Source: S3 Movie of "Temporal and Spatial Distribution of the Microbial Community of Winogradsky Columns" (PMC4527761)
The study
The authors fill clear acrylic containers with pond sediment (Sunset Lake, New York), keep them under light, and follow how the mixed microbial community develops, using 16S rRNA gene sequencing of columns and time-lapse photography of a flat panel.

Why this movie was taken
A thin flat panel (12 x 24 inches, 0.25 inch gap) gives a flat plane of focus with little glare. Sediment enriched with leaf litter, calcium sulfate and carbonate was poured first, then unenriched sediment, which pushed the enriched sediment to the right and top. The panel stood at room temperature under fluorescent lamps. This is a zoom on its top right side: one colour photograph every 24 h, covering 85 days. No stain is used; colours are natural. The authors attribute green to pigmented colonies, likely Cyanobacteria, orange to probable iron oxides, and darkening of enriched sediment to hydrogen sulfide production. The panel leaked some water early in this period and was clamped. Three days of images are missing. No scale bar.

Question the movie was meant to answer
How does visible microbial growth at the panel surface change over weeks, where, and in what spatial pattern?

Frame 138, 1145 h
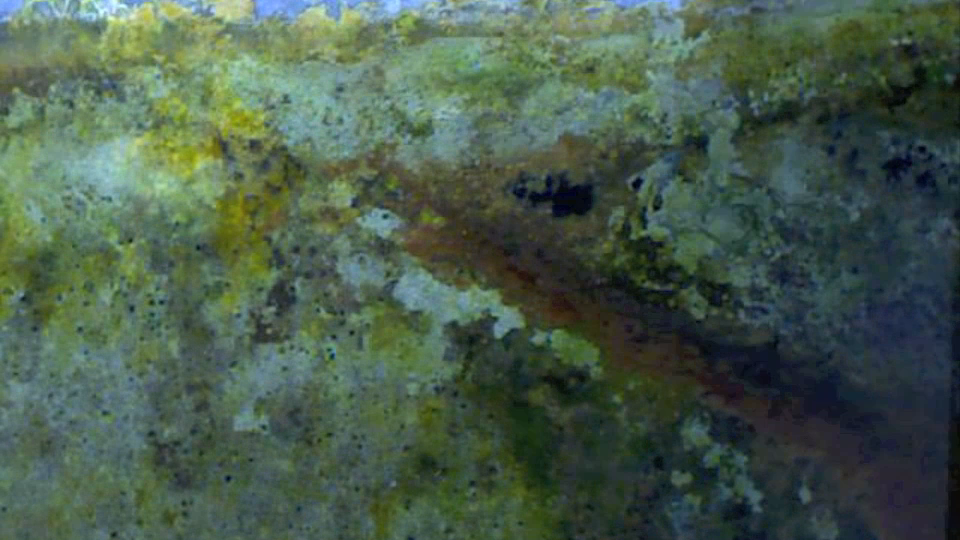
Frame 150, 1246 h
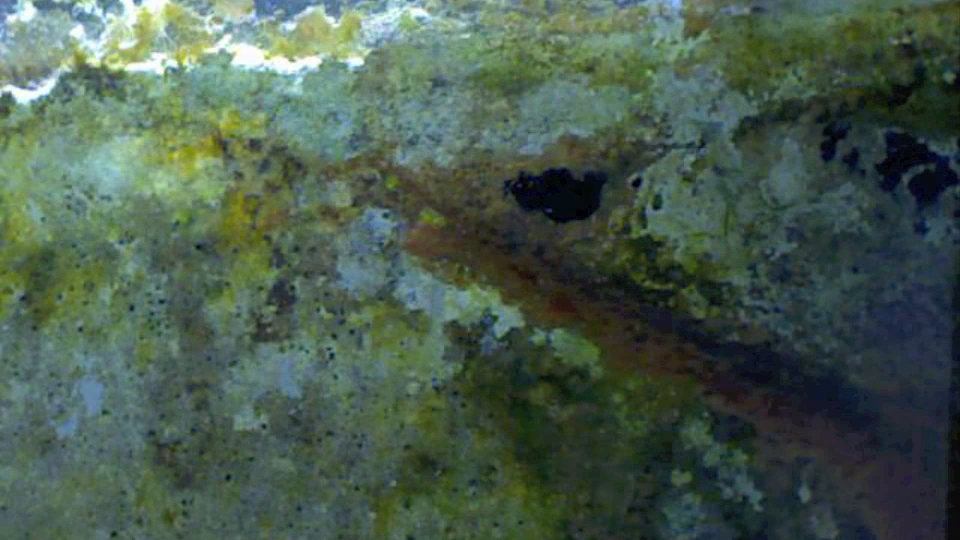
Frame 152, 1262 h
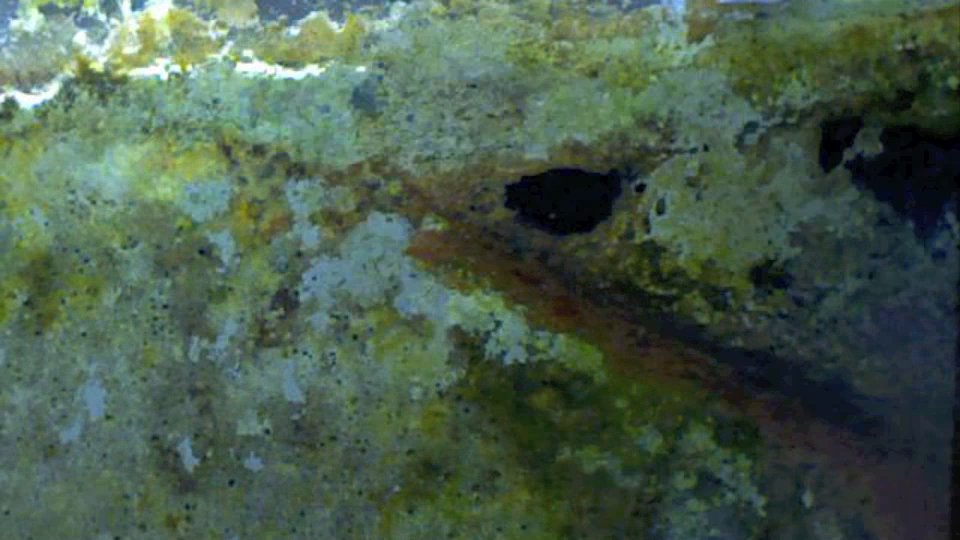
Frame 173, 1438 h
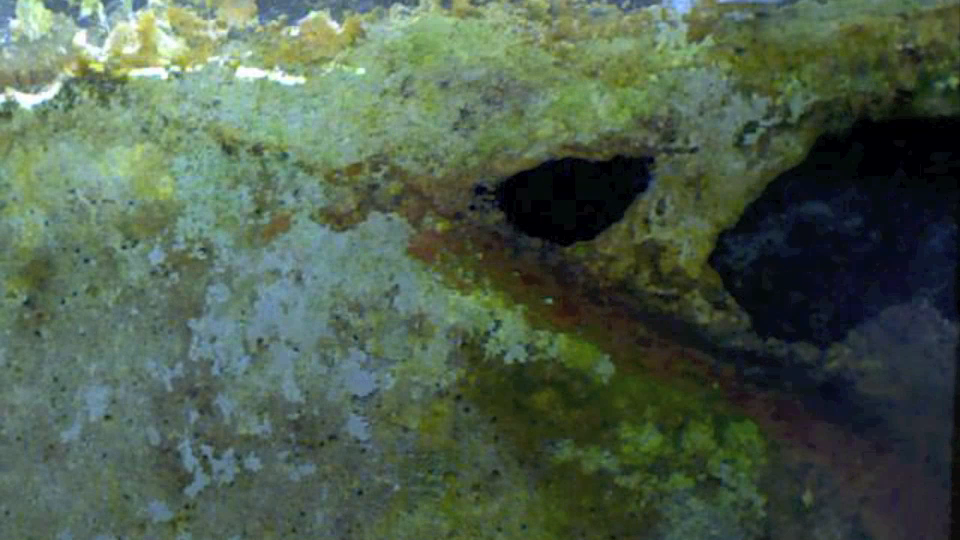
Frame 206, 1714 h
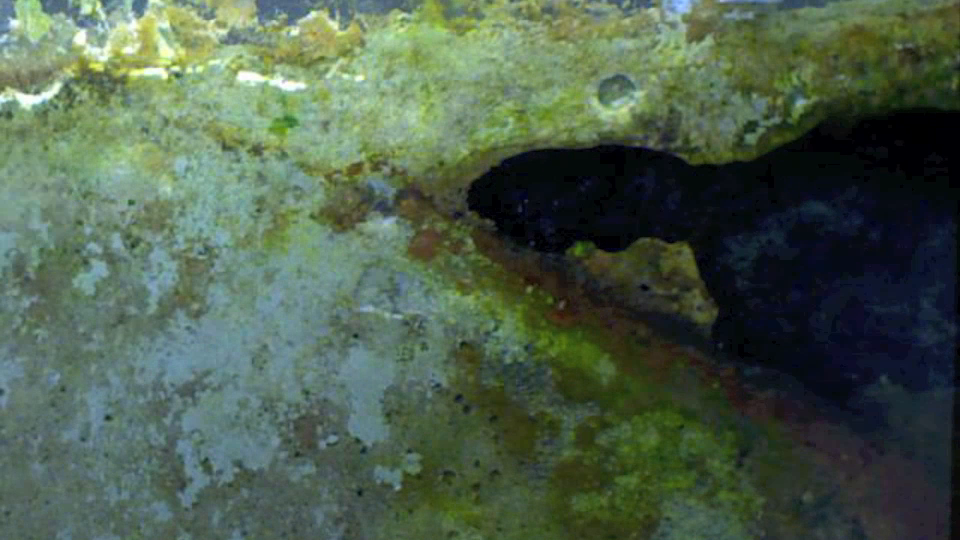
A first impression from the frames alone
The late hollow stays within the former sulfide wedge and stops at the old iron-oxide band. Frames: the dark openings start separately in the second rust arm and deep in the wedge, then merge into a dark region largely within the area once occupied by the black wedge and its rim. The lower edge runs along the original band and does not cut through it by 2040 h. The last part of the bridge to survive is the ridge beside that band. Inference: loss of volume may be confined to litter-enriched sediment, or iron oxide may cement a resistant wall. The second, thinner rust arm did not resist, so oxide alone is not a sufficient explanation.

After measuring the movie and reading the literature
Black patch reappears inside its original mud boundary
In one panel, growth covering a patch of black, leaf-enriched mud clears away from several points, and the black area that reappears stops near the rust line, which lies close to the join between the two muds poured on day 0.

The tests that would decide between a hollow and black sediment, namely a section, side lighting or any depth cue, cannot be run on this movie. There is also only one event in one panel.

Within that limit the described geometry is real. Dark openings appear separately in the thin second rust arm and at the upper right, then lower in the wedge, and merge by about frames 190-206. At frame 245 the dark area re-covers 79% of the frame-1 black wedge, but 27% of it lies outside that outline. In S3 at most 0.5% lies beyond the day-9 rust ridge at any threshold. In the full-panel movie, 0 of 233 sampled frames from about day 93 to 248 show the connected dark area passing more than 8 px beyond the ridge. Most earlier frames, 221-280, had too little contrast to use.

Why it stops there is a separate matter. At day 0 the wedge is already a separate, lighter body: the enriched sediment displaced on pouring. Rust forms along its lower edge within days, and then the wedge blackens spot by spot. The late edge lies near my day-0 interface, though loosely: offsets of -1 to +20 px depending on threshold, with 2-11% of the area beyond it, and the rust ridge lies 21-41 px further out. Rust band and material boundary are too close to separate, so a resistant wall is untested. The band also loses redness, and a second black body forms late on its other side, in unenriched sediment.

For the hollow, fixed boxes give median luminance 11.3 and 8.7 at frame 1 against 12.7 and 12.0 at frame 245. That agrees with re-exposed black sediment but would not exclude a shadowed gap. The authors describe growth covering 'the black sediment', then clearing from points that merge, and their dark-grown column has a largely black enriched layer. Against my reading stand the smooth rim, the doubling of dark area across the missing days, flecks that do not match the early wedge, and green spreading down over the patch later. I favour re-exposed sediment, with a thin gap possible.

The paper reports the clearing, merging, interface changes and sulfide darkening, but not the stop near the band. Oxide layers beside sulfidic black sediment are known, as is the link between darkness and sulfide. What is left is a small descriptive detail, largely expected from how the panel was poured.

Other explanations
1. Real void or thin water/gas-filled gap (about 25%; thin gap likelier than deep cavity). For: smooth rim, doubling of dark area across the missing days, later downward spread of green. Against: similar colour to early black sediment, authors' description. Not decidable from these images.

2. Iron oxide as a mechanically resistant wall (about 5%). For: 0 of 233 frames crossing. Against: band and material boundary nearly coincide, so they cannot be separated; the thinner second rust arm opened; band redness fades. No mechanical test.

3. Redox 'iron firewall' as a contributor (about 20%, compatible with the leading explanation). For: established chemistry, fading band. Against: no chemistry; a second black body appears late on the other side, in unenriched sediment (dark pixels 2 at S1 frame 411, 1,401 at 745).

4. Phage-like clearing (authors' suggestion): could explain loss of cover, not where black ends. Not tested.

5. Camera or exposure artefact: excluded as the main cause.

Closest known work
Nearest: PMC4527761 (source, opened): the same event, as cleared growth over black sediment. Left over as new: only the measured lower limit near the rust line, in one panel.
PMC11021937 (opened): iron-oxide layer over black sulfidic sediment delays sulfide efflux. Same: oxide bordering black sediment. Differs: marine cores, measured chemistry, oxide consumed.
PMC4471228 (opened): sediment images in which darkness tracks acid-volatile sulfide and saturation tracks iron oxyhydroxide; no time-lapse.
PMC4125166 (opened): Winogradsky columns with black metal-sulfide sediment; no panel or front.
Searches on voids, mat detachment and phage clearing gave no closer case.

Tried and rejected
- Colour match in a zone selected as dark at frames 1, 206, 225 and 245 (RGB 5/9/18 both times, shading r = 0.59): partly circular, replaced by fixed boxes, where the match is close but looser.
- Fleck matching (r = 0.06-0.08): does not support one unchanged surface, but frame 9 already decorrelates (r = 0.19), so not decisive.
- Fixed luminance threshold in S1: fails after about day 120, when the wedge turns bluish; replaced by a relative threshold, itself unusable in most frames 221-280.
- Frame-1 edge offsets at thresholds 25-30: contaminated by dark patches below the band.
- Late red-ridge positions: too weak.
- No centimetre scale: panel edges are cropped.

